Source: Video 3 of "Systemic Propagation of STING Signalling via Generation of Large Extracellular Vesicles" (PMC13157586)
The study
The authors use a Drosophila larval tumour model, in which clones of cells in the eye-antennal imaginal disc are made to express oncogenic RasV12, with or without loss of the polarity gene scribble, and study material released by such cells and how the host responds to it.

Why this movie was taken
It is one of a pair comparing RasV12 clones (this file, by its name) with RasV12, scrib-/- clones (Video 4). The disc was dissected from a third-instar larva (6 days after egg laying for RasV12, per the methods) and filmed live ex vivo in culture medium by confocal microscopy. Clone cells express GFP, shown here in greyscale; cells outside the clones are unlabelled. Single panel, projection of a 10 µm stack. Printed clock 0 to about 16 min, 17 frames, so about 1 min apart. Scale bar 5 µm. No genotype label is printed, so a swap with Video 4 cannot be ruled out.

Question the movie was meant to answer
How do the GFP-marked cells and their outlines behave over time, and does any GFP-positive material separate from them or not?

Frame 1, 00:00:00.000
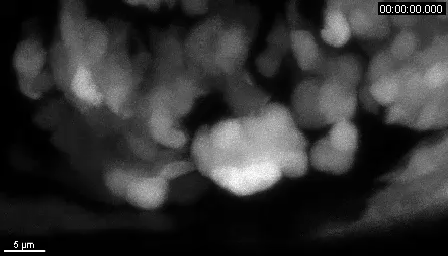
The eye-antennal disc is a folded epithelial sac whose cells are normally columnar, held together by apical junctions and resting on a basement membrane. RasV12 keeps Ras signalling switched on in the clone cells, driving growth and survival. In other work, RasV12 clones alone overgrow but largely keep their epithelial organisation, whereas losing Scribble as well disrupts polarity and makes them invasive. GFP fills the clone cells, so it reports their outlines and any cytoplasm they release; dark areas may be unlabelled neighbours or fluid-filled space. The movie asks whether these cells hold their borders or shed GFP-positive material.

At the start, the clone cells form lobed clusters rather than a smooth sheet. The brightest cluster, about 14 µm across, bulges into a dark region with a sharply bounded, rounded edge. Many lobes are 3–5 µm wide, close to the size of a disc cell body, so they are probably cells or parts of cells, though large blebs are possible. A short, thin bridge seems to link this cluster to a two-lobed body nearby, but the projection could simply overlay separate depths. I see no clear scatter of small GFP-positive particles in the dark spaces; one frame cannot show whether any lobe is pinching off.

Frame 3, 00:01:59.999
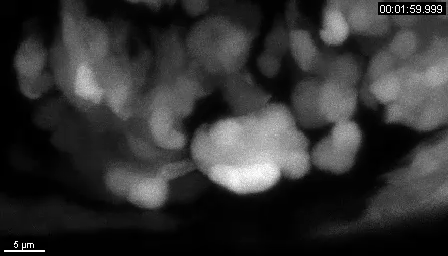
The clone cells largely hold their shapes over these two minutes, and no GFP-positive piece separates from them. The brightest cluster keeps the same lobes and smooth outer edge, and its thin bridge persists without visibly thinning. In other cells, actomyosin-driven blebs typically swell and retract within a minute or two, so lobes this stable are more likely cell bodies or lasting protrusions than cycling blebs, although brief blebs could fall between frames taken a minute apart.

The clearest change is in the two-lobed body on the side of the cluster away from the bridge. Its upper lobe shifts outward by roughly half a micrometre, and the cleft and brightness difference between the lobes soften. This probably reflects slight cortical reshaping, or one cell sliding or tilting over another. Mixing of GFP through shared cytoplasm is possible, but changing overlap within the projection could look the same. The lobes are not pinching apart.

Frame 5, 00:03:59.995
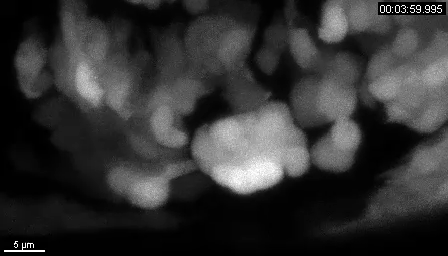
The clone cells keep shifting within their cluster while holding together, and no GFP-positive piece separates. In the brightest cluster, the strongly labelled outer lobe has an uneven inner border that now slants more steeply: one side moves inward by roughly a third of a micrometre and the other recedes by about as much, while the free edge hardly moves. It is probably a cell with more GFP, or a thicker part of one, tilting against its neighbours; a bleb would more likely push out the free surface. The thin bridge persists.

In the two-lobed body, the cleft and brightness step between the lobes return, so the earlier softening was reversible and GFP mixing now looks unlikely. Its upper lobe meets an adjoining pair of overlapping cells, and that contact, about 2.4 µm wide before, narrows to about 2 µm, as if the lobe were drawing back while still attached. Above the cluster, a large, dim, rounded cell about 7–8 µm across is overlapped by a smaller cell roughly 1.7 times brighter. Both keep their brightness, so they are more likely two cells with different GFP levels than one cell forming a bulge, though thickness could contribute.

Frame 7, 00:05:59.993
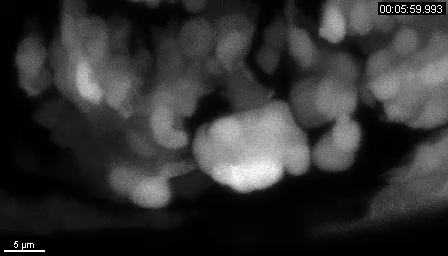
The most striking change is in the large, dim, rounded cell above the brightest cluster. It resolves into a rounded body about 3.5 µm wide on one side and a dim cap behind the overlying brighter cell on the other, with a cleft between them that is shallow after one minute and clear after two. The timing and the earlier round shape could fit cytokinesis, since disc cells round up to divide. However, the bodies look small for the products of a cell this size, and no chromatin or furrow marker is present. A third dim body, about 2 µm across, also becomes distinct at the lower edge between them; it might be a bleb, a large vesicle or a process, but it stays in contact with the cells. Overlapping parts moving in depth could produce all three.

In the brightest cluster, the strongly labelled lobe's inner border flattens again and a brightness step develops across it, while its free edge stays nearly fixed. The earlier tilt was therefore reversible. The bridged body's near lobe becomes rounder and moves about 0.4 µm toward the brightest cluster, with the bridge still spanning the gap. No GFP-positive piece visibly detaches.

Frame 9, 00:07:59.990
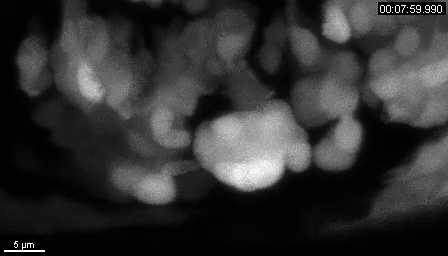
The large rounded cell loses most of the cleft that had just opened. The gap between its dim bodies fills in within the first minute and stays shallow in the second, so their outlines begin to rejoin. This weakens completed cytokinesis, in which a furrow should deepen and persist, and favours parts of the cell, or overlapping cells, shifting in depth. A furrow that formed and regressed is possible but cannot be tested without chromatin or myosin markers. The small dim body beneath stays in place, still touching the cells.

The bridged body moves as a coherent piece of the clone rather than pinching off. Its near lobe advances about half a micrometre further toward the brightest cluster, mostly in the second minute and beyond the drift of surrounding cells, while its cleft with the far lobe softens. The bridge loses over a third of its GFP signal but still spans the gap. It could be contracting and pulling the lobe in, but contraction should concentrate GFP; tilting out of the imaged depth explains both movement and dimming more simply.

The strongly labelled lobe keeps its internal brightness step, with its free edge nearly fixed. No GFP-positive piece visibly leaves the clone.

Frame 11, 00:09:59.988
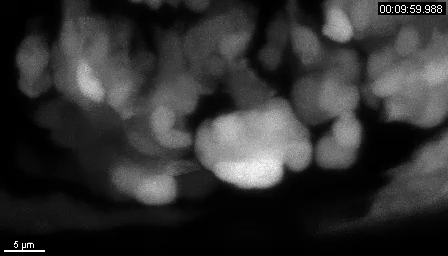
The clone cells keep adjusting their surfaces and overlap while staying joined, and no GFP-positive piece separates. The large rounded cell is now one continuous oval: its dim bodies have rejoined and wrap around the brighter cell, which overlies its side. Rejoining argues further against a completed division. The bright cell has kept its higher GFP signal since the start, as expected of a neighbour rather than a new daughter. The small dim body remains tucked beneath the oval.

The strongly labelled lobe flattens: after allowing for drift, the tip of its free edge draws in by about 0.15 µm while its flank bulges by about 0.2 µm, and its internal brightness step softens. The two-lobed body's outer surface also flattens slightly, earlier in the interval, while its cleft persists. Such small, slow changes fit cortical tension or contact with an unlabelled neighbour better than vesicle budding, although tilting could look the same.

The bridged body stops advancing and drifts with the brightest cluster. The bridge is fainter and streaked but still traceable, so a shift in depth remains the simplest reading. A tiny bright tip on the dim cell touching the cluster weakens without disappearing; it could be retracting or changing depth, and I cannot see it being released.

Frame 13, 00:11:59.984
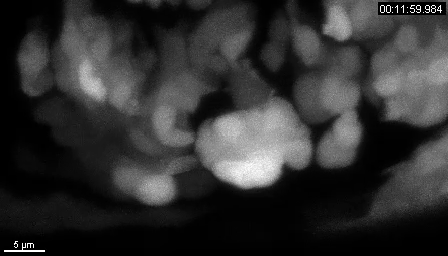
The two-lobed body reshapes as a unit, and its lobes do not separate. Its upper lobe stays joined to the adjoining cell pair by a neck about 2 µm wide. In the second minute the neck's outer edge shifts toward the free side, so it lines up more nearly with the lobe's flank, while the notch between the lobes on the side facing the brightest cluster smooths out. The width of the neck hardly changes; vesicle budding should instead narrow it. The cells may be pressing more closely together, or the upper one may be sliding along an adhesive contact with the pair, but tilting in depth would look similar and no junction marker is present.

The strongly labelled lobe's free edge becomes rounder again, and its inner border blurs, continuing the reversible reshaping and changing overlap. The large cell above the cluster stays a single oval, giving no new support for division, and the small dim body still sits beneath it. The bridge brightens to about twice its earlier signal while the near lobe stays put, so its dimming was reversible and fits a change in depth better than rupture or loss of GFP.

The tiny tip on the dim cell brightens again in the same place, so it was neither released nor permanently retracted. No GFP-positive piece visibly detaches.

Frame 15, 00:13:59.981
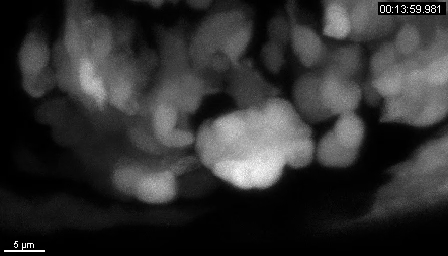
The clone cells continue to reshape without visibly separating. In the two-lobed body, the neck joining the upper lobe to the adjoining pair stays displaced toward the free side for the first minute, then shifts back by about 0.35 µm in the second, exposing more of the lobe's rounded shoulder. It stays close to 2 µm wide and does not break. A lasting contact whose position shifts under changing cortical tension could explain this, as could tilting in depth; I see no fragment left behind.

The small dim body beneath the large oval cell, about 2 µm across, is more sharply outlined because a dark crescent opens between it and the oval. It has been there for about nine minutes, far longer than the minute or two usual for a bleb in other cells, so a lasting process, a neighbouring cell's edge or a retained vesicle is likelier. It still abuts the cells.

The bridge looks thinner and streaked, with slightly less signal than two minutes ago but more than when it was faintest. It may be stretching or shifting depth, but it has not broken.

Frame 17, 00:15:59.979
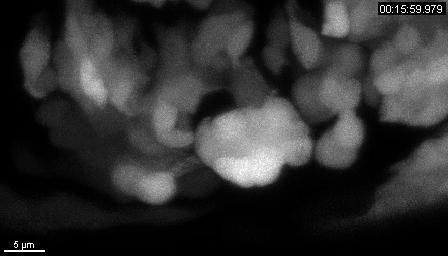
The two-lobed body stays attached to the adjoining pair by the same neck, which remains just under 2 µm wide while the tapering part of the upper lobe reaches about 1.6 µm in length. A contact that persists while the cells shift fits lasting adhesion under tension, though slow tilting in depth could look the same. The lobes stay joined.

The small dim body beneath the large oval cell loses contrast over both minutes as the dark crescent beside it fills, with no particle appearing nearby. This fits a process or neighbouring cell changing depth better than vesicle release. In the last minute, another oval cell in the upper part of the clone lengthens from about 5.3 to 5.9 µm and becomes pointed toward a thin process, as if drawn out along it, although a tilt could do the same. A small bump and notch become clearer on the brightest cluster's upper shoulder, but remain attached. The bridge persists, so its thinning did not lead to a visible break.

Across 16 minutes, these clone cells reshape without visibly shedding GFP-positive pieces. Vesicles too small or dim to resolve, or brief releases between frames, remain possible.

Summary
Constitutively active Ras drives growth and survival in these GFP-marked clone cells. In other work, RasV12 clones alone in eye discs overproliferate but stay benign (PMC12489090), and small RasV12 clones in discs round up into cysts (PMC5282066). Here the cells form lobed clusters from the start, and reshape gently without dispersing. Between 0 and 4 min the brightest cluster shifts its internal borders. By 6 min the large, dim, rounded cell above it resolves into separate bodies, but the cleft closes from 7 min and one oval remains by 10 min, so parts changing depth are likelier than a completed division. The bridged body advances about 1 µm toward the brightest cluster, mostly between 4 and 8 min, and largely stays there. The bridge fades to about a third of its starting signal by 10 min, then partly recovers without a visible break. From about 4 min the two-lobed body keeps a neck about 2 µm wide to an adjoining cell pair. The brightest cluster drifts about 1 µm inward with its neighbours. Cortical tension and lasting adhesion could explain this reshaping, and tilting in depth some of it, but neither actomyosin nor junctions are labelled.

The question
The clone cells change their outlines slowly, usually by half a micrometre or less, and no GFP-positive piece visibly separates. The brightest cluster keeps its main lobes, the two-lobed body stays whole, and no particles appear in the dark spaces. The closest candidate, a dim body about 2 µm across, is visible from 5 min onward beneath the large cell, always in contact with tissue, and only loses contrast by 16 min. In the companion RasV12, scrib-/- movie (Video 4), rounded bodies about 2 µm across do separate from the clone edge within minutes and remain apart in the medium. Pieces of that size leaving these cells into the dark spaces should therefore have been visible. The contrast fits the supplement's genotype labels and makes a file swap unlikely. Still, this is one field per genotype, with more enclosed dark spaces here than in Video 4, and small vesicles, release between frames or pieces hidden by the projection cannot be excluded.

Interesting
A hooked cell beside the brightest cluster curves around a dim patch about 2 µm across, clearer from 4 min onward. It could be cupping a neighbour or debris, as in early engulfment, or simply bending around a gap. Confidence is low; a membrane marker, a phagosome marker and full z-stacks would test it.

The large rounded cell opens and closes a cleft within about five minutes. Movement in depth is the simplest cause, but a division furrow that regressed is possible. I am sure the cleft closes, not why. Histone and myosin markers with full z-stacks would separate these.

The neck between the two-lobed body and the adjoining pair keeps its width while its taper lengthens from about 1 to 1.6 µm. This suggests a lasting adhesion under tension. I am fairly sure the neck persists, but not of its cause. E-cadherin and myosin imaging, plus laser cutting of the neck, would test it.

In the last minute an oval cell in the upper part of the clone becomes longer and pointed toward a thin process. The cell may be stretching, or the explant may be relaxing or tilting. I am fairly sure of the shape, unsure of the cause, and a longer movie with volumetric imaging and a myosin inhibitor would help.

